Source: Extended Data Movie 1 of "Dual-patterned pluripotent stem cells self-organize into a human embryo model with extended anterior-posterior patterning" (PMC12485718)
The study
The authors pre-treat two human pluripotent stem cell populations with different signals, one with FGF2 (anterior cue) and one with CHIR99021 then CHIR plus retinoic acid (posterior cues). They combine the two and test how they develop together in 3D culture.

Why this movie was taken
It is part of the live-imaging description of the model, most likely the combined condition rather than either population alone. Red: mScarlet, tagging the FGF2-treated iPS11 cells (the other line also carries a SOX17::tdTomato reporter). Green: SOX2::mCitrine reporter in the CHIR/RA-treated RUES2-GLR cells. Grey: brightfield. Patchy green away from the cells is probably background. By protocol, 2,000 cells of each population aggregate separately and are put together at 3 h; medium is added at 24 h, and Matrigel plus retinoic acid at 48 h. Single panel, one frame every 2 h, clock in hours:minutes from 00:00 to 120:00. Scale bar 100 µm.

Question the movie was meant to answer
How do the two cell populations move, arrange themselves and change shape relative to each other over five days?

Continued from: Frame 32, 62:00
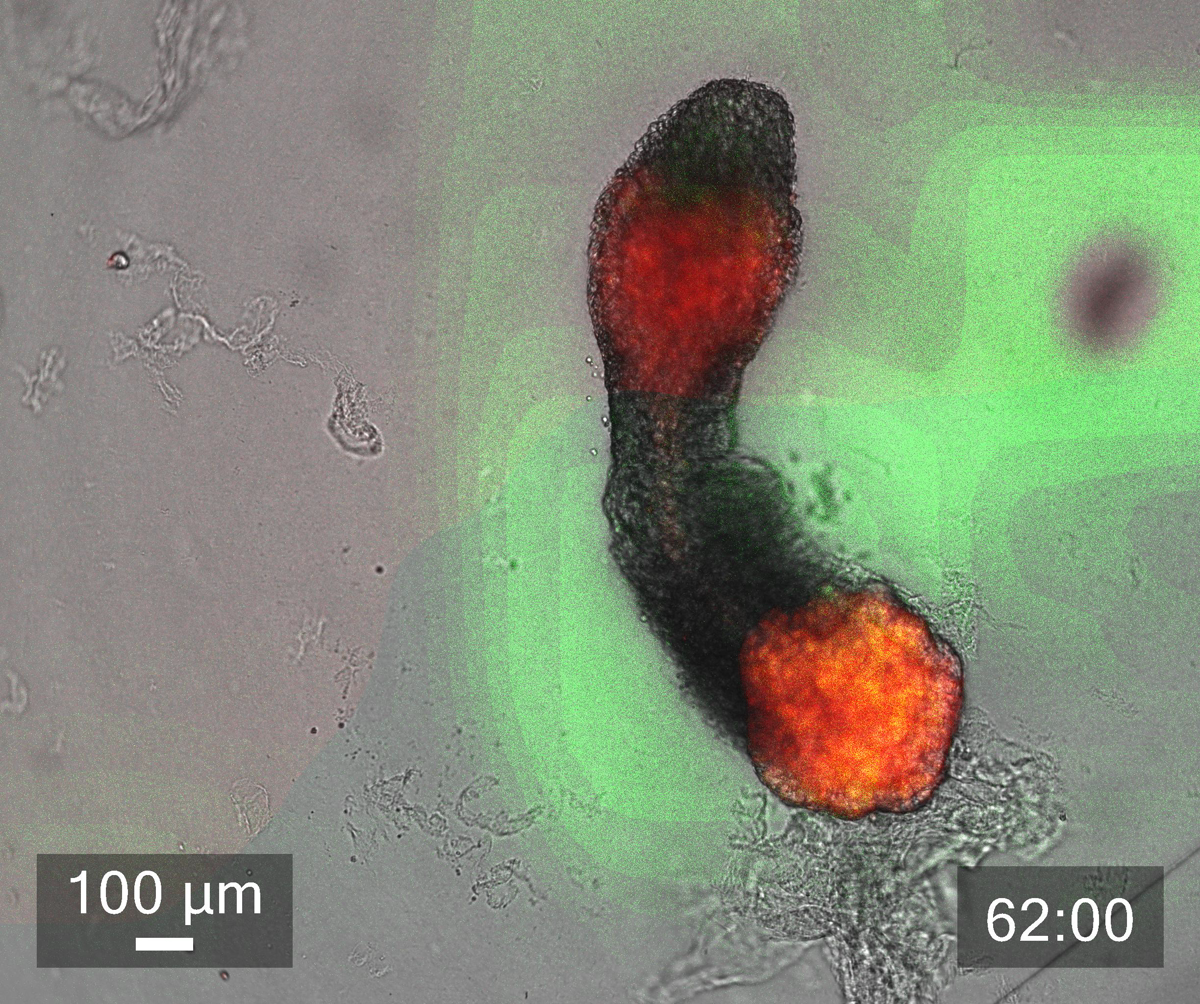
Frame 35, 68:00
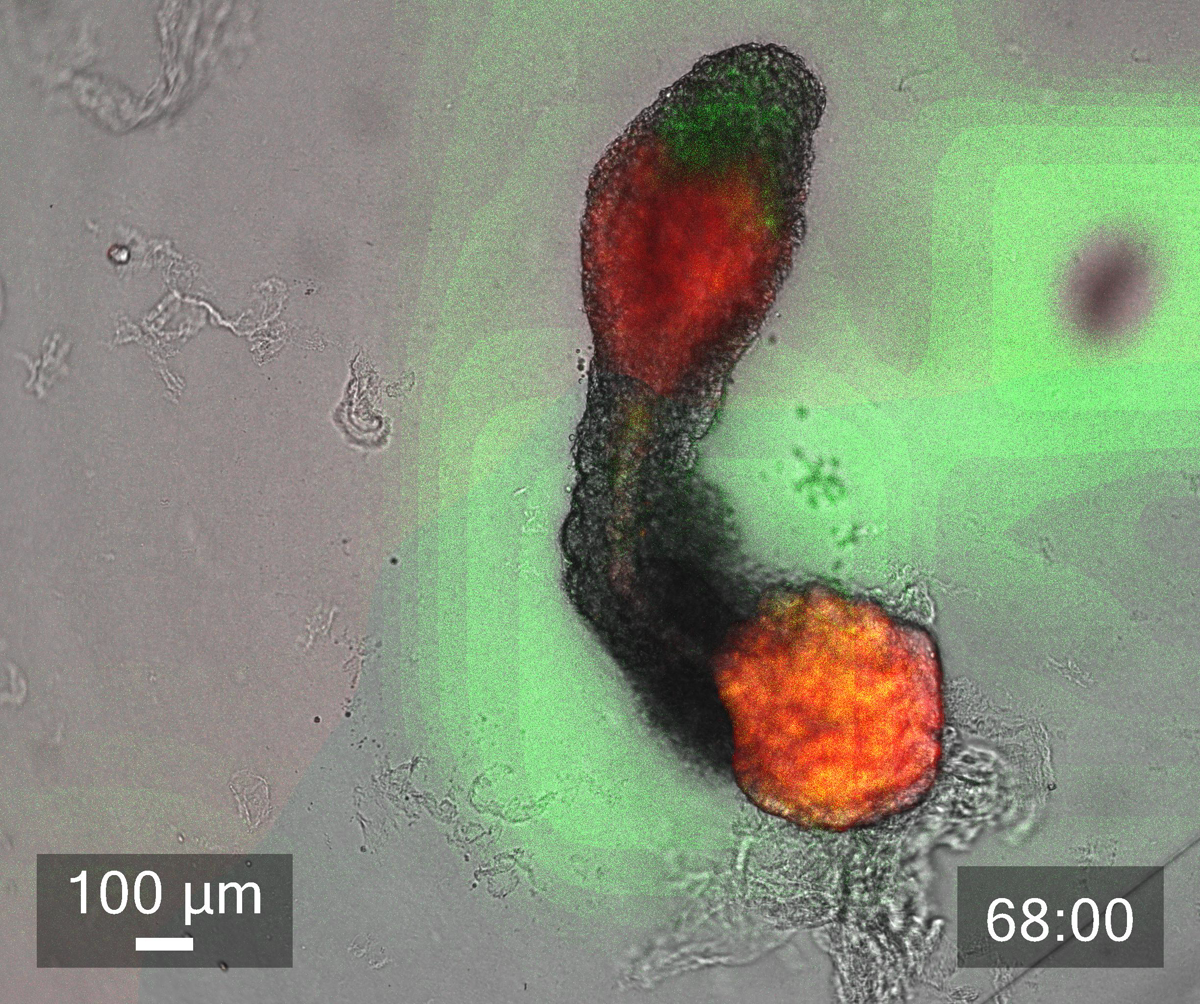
The RUES2 tip is gaining SOX2 reporter, probably because neural or neuromesodermal-like progenitors are accumulating there. SOX2::mCitrine strengthens at each step from 62:00, and by 68:00 it extends along one flank of the inner FGF2 lobe. Retinoic acid, added around 48 h, could drive this: in other RUES2-GLR gastruloids it raises this reporter in a dose-dependent way [PMC11469962]. Uneven background leaves the size of the rise uncertain here.

Elongation continues at close to its earlier pace when followed along the curved midline, which grows from about 1,410 to 1,585 µm over six hours. End-to-end length rises only from about 1,300 to 1,375 µm because the deepening bend hides the rest. The tip gains roughly 25 µm, the lobes separate by about 35 µm, and the head enlarges slightly.

Both edges of the SOX2-low collar develop rounded bulges roughly 70 µm apart, flanking the FGF2 strand. These could be early segmentation of paraxial-like mesoderm, but no clear boundaries cross the tissue, so surface folding remains possible. The mScarlet bridge was continuous at 64:00. The head's outline has smoothed, weakening my suggestion of epithelial buds.

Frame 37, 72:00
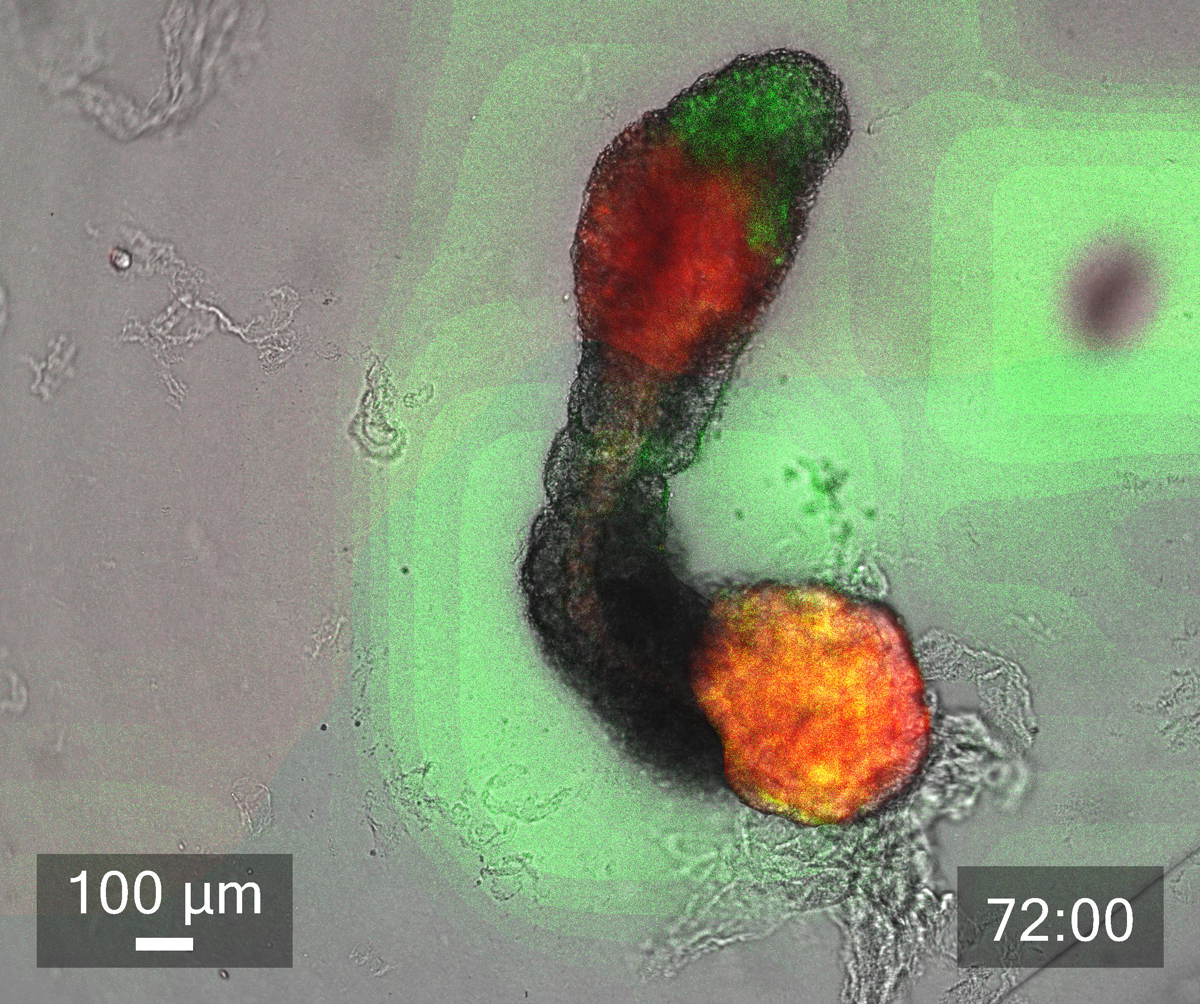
The SOX2-low RUES2 collar is dividing into more distinct blocks, which strengthens the case for early segmentation of paraxial-like mesoderm. By 72:00, notches indent both edges at nearly the same level, on either side of the mScarlet-positive strand, and the smooth-edged blocks beside them are roughly 100 to 150 µm long. In embryos, somites form as mesoderm epithelialises and clefts separate successive blocks. Here no cleft visibly runs inward to the strand, and one pair of notches could still be buckling where the body bends.

The collar also bows outward by about 70 µm and slims at the bend from roughly 300 to 245 µm, while tip-to-head distance stays near 1,375 µm. Lengthening has therefore probably shifted into bending, perhaps because the head is held by the surrounding matrix or one flank extends faster.

SOX2 reporter brightens further, fills more of the tip and reaches slightly farther along the inner lobe's flank, fitting neural progenitor expansion. Faint SOX2 signal at the inner notch remains uncertain against the uneven background.

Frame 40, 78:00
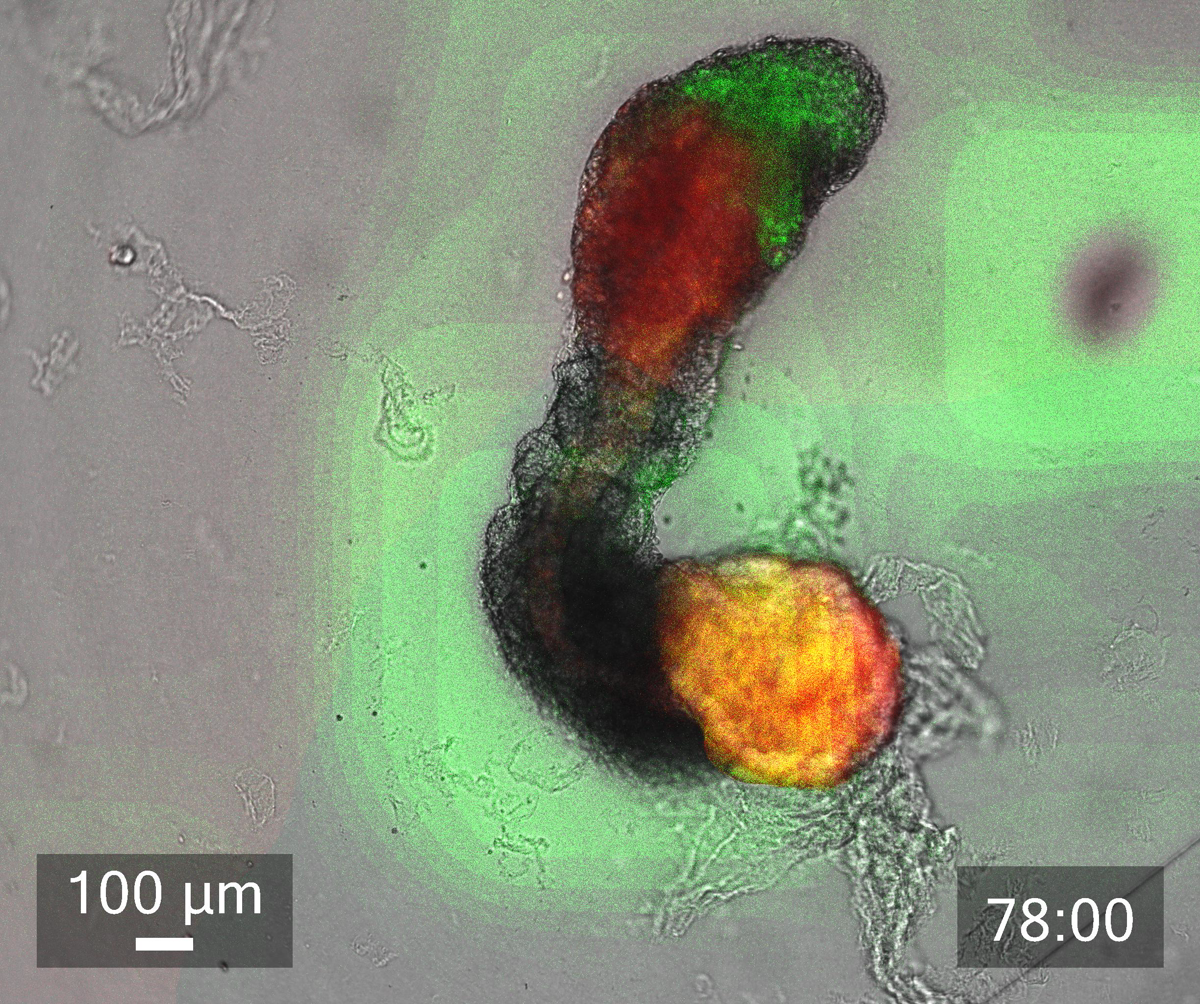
The body is curling faster than it lengthens. The RUES2 collar bows outward by another 75 µm or so and the FGF2 head moves roughly 85 µm toward the bend without clearly enlarging, while the curved midline gains only a little, from about 1,660 to 1,700 µm. Projected area still grows by about 8%, so new tissue is beginning to widen the body instead of extending it.

Gel strands near the head shift with it, so the head probably drags attached matrix and my idea of a fixed anchor needs softening. On the collar's outer side, however, the nearer strands move about 70 µm toward the body, against the bowing, which drag cannot explain; cells pulling on the matrix could. Faster growth on the outer flank or contraction on the inner flank could drive the curl.

The inner FGF2 lobe stretches and tapers toward the bridge, probably through tissue flow or rearrangement. The collar's outer edge carries several successive rounded bulges, but the opposite notch has smoothed, weakening the case for paired segments.

SOX2 reporter brightens in the tip and flank strip without spreading much farther. The faint patch at the inner notch also strengthens and moves with the tissue, so it is probably real expression in RUES2 cells, perhaps neural-like progenitors beside the strand.

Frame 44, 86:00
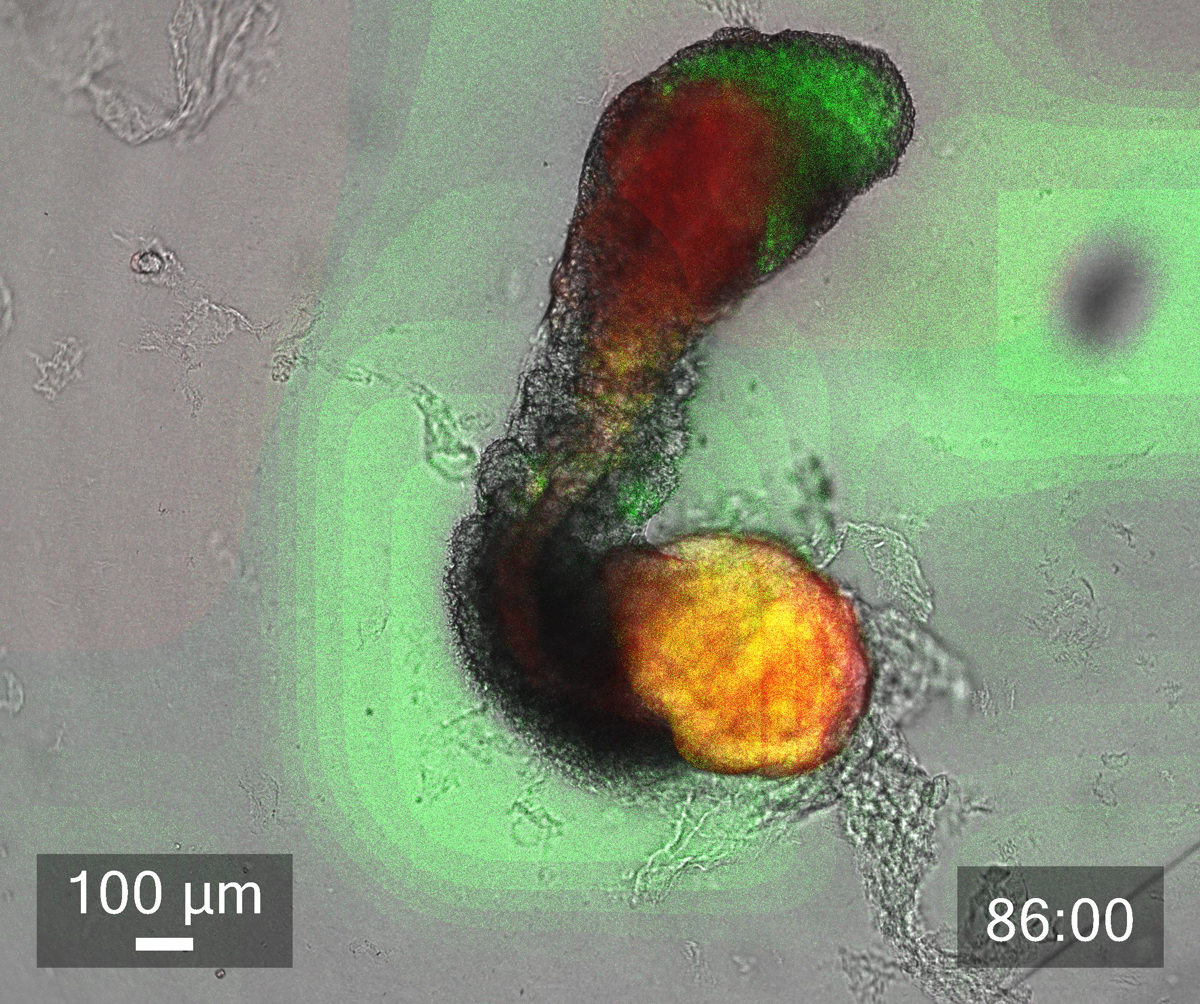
The curl has nearly stalled, and the body now mostly pivots as one piece while thickening. The FGF2 head and RUES2 collar drift about 60 µm one way and the SOX2-positive tip about 50 µm the other, while tip-to-head distance and the depth of the bow barely change. Projected area rises by about 10% and the narrowest part of the collar widens from about 215 to 255 µm, so growth now goes mainly into girth.

Gel strands beside the outer collar go on creeping toward it, against its motion, as they have since about 60:00. Passive drag alone does not account for this; cell traction on attached matrix or gel settling could.

Inside, the mScarlet-positive strand shows as a curved cord along the outer half of the bend, with the inner lobe tapering further into it. Dense RUES2 tissue fills the inner side, so unequal tissue on the two flanks may help set the curve, or may be its result.

The SOX2 patch at the inner notch becomes more compact, with a smaller, less certain spot across the strand; these may be local neural-like clusters. One smooth bulge persists on the outer flank, but still no cleft reaches the strand.

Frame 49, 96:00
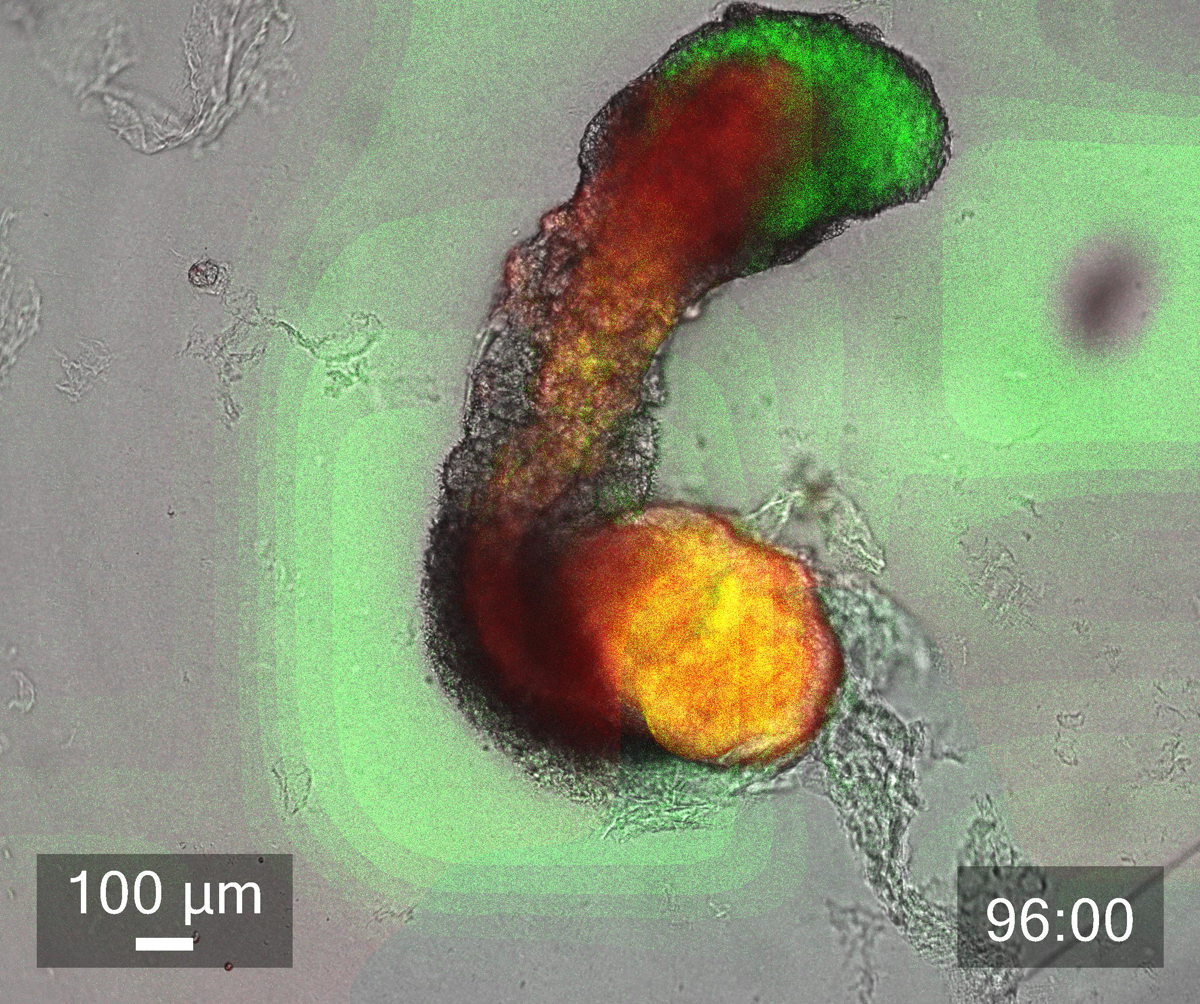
The body is curling again, now mainly at its SOX2-positive end, so the stall at 86:00 was temporary. The tip advances about 75 µm while turning toward the head's side, and a smooth concavity forms beneath the SOX2 flank. SOX2 reporter fills a larger, brighter tip, nearly doubling its area, probably through continued neural progenitor expansion.

The mScarlet-positive taper looks much broader where it enters the collar, but the broadening comes in jumps as a display boundary passes along the neck, so FGF2 cells flowing into the collar are not established. The sudden red-channel rise at the bend by 96:00 follows such boundaries too and is not expression. The collar itself does thicken, from about 255 to 280 µm at its narrowest.

Matrix strands and a loose cell keep approaching the outer collar, the cell by about 100 µm and farther strands by less. Movement that weakens with distance favours cell traction over settling. A round FGF2-only aggregate recorded in another well draws in its gel in the same way, so such pulling does not by itself produce a bend.

The collar's outer bulge flattens, further weakening the case for segmentation. Reddish cells along its outer edge could be stray FGF2 cells or SOX17::tdTomato-expressing RUES2 cells.

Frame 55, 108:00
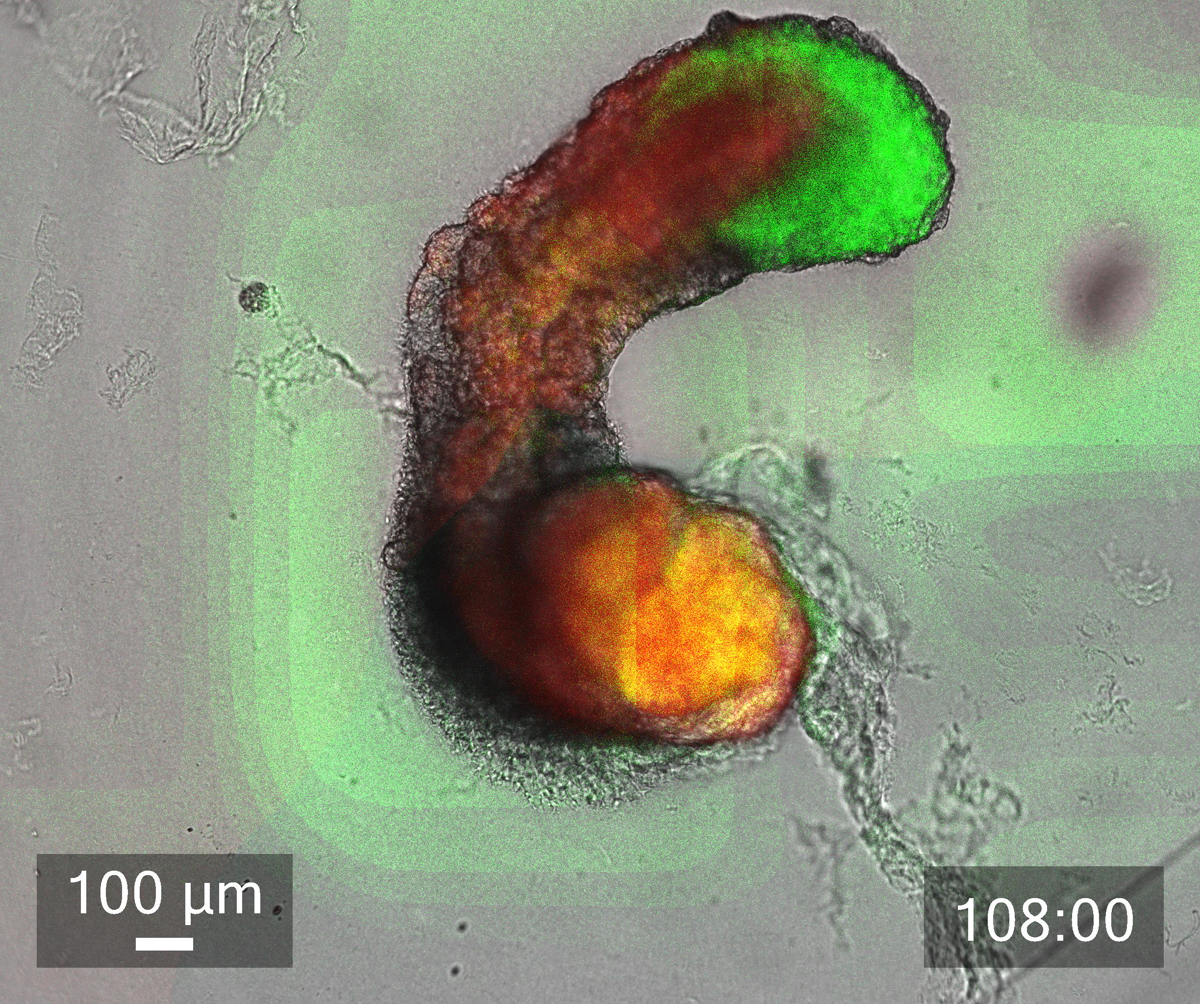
The body is folding into a tighter C, with its middle moving most. The RUES2 collar bows steadily outward, by roughly 75 µm at the bend and up to 150 µm nearer the tip, and the concave edge follows by about 90 µm. The tip barely shifts, the FGF2 head moves about 80 µm, and the gap between head and tip falls from about 460 to 375 µm. The inner edge smooths into an arc. This fits growth between slow-moving ends, or faster growth on the outer flank; the collar also thickens, from about 280 to 335 µm at its narrowest.

Red-channel signal now spans most of the collar between the inner lobe and the bend. Because display boundaries still cut across this region, the movie does not show whether FGF2 cells have spread there or were always present and hidden. Dense tissue still lies between the strand and the head.

The SOX2-positive tip thickens and brightens, and its signal spreads along the concave flank, consistent with continued neural progenitor expansion.

A loose cell and its matrix strand move about 90 µm inward, until the strand meets the outward-moving collar. Traction remains likely, and could now help pull the bend outward. Clefts still do not cross the collar, so segmentation is not established.

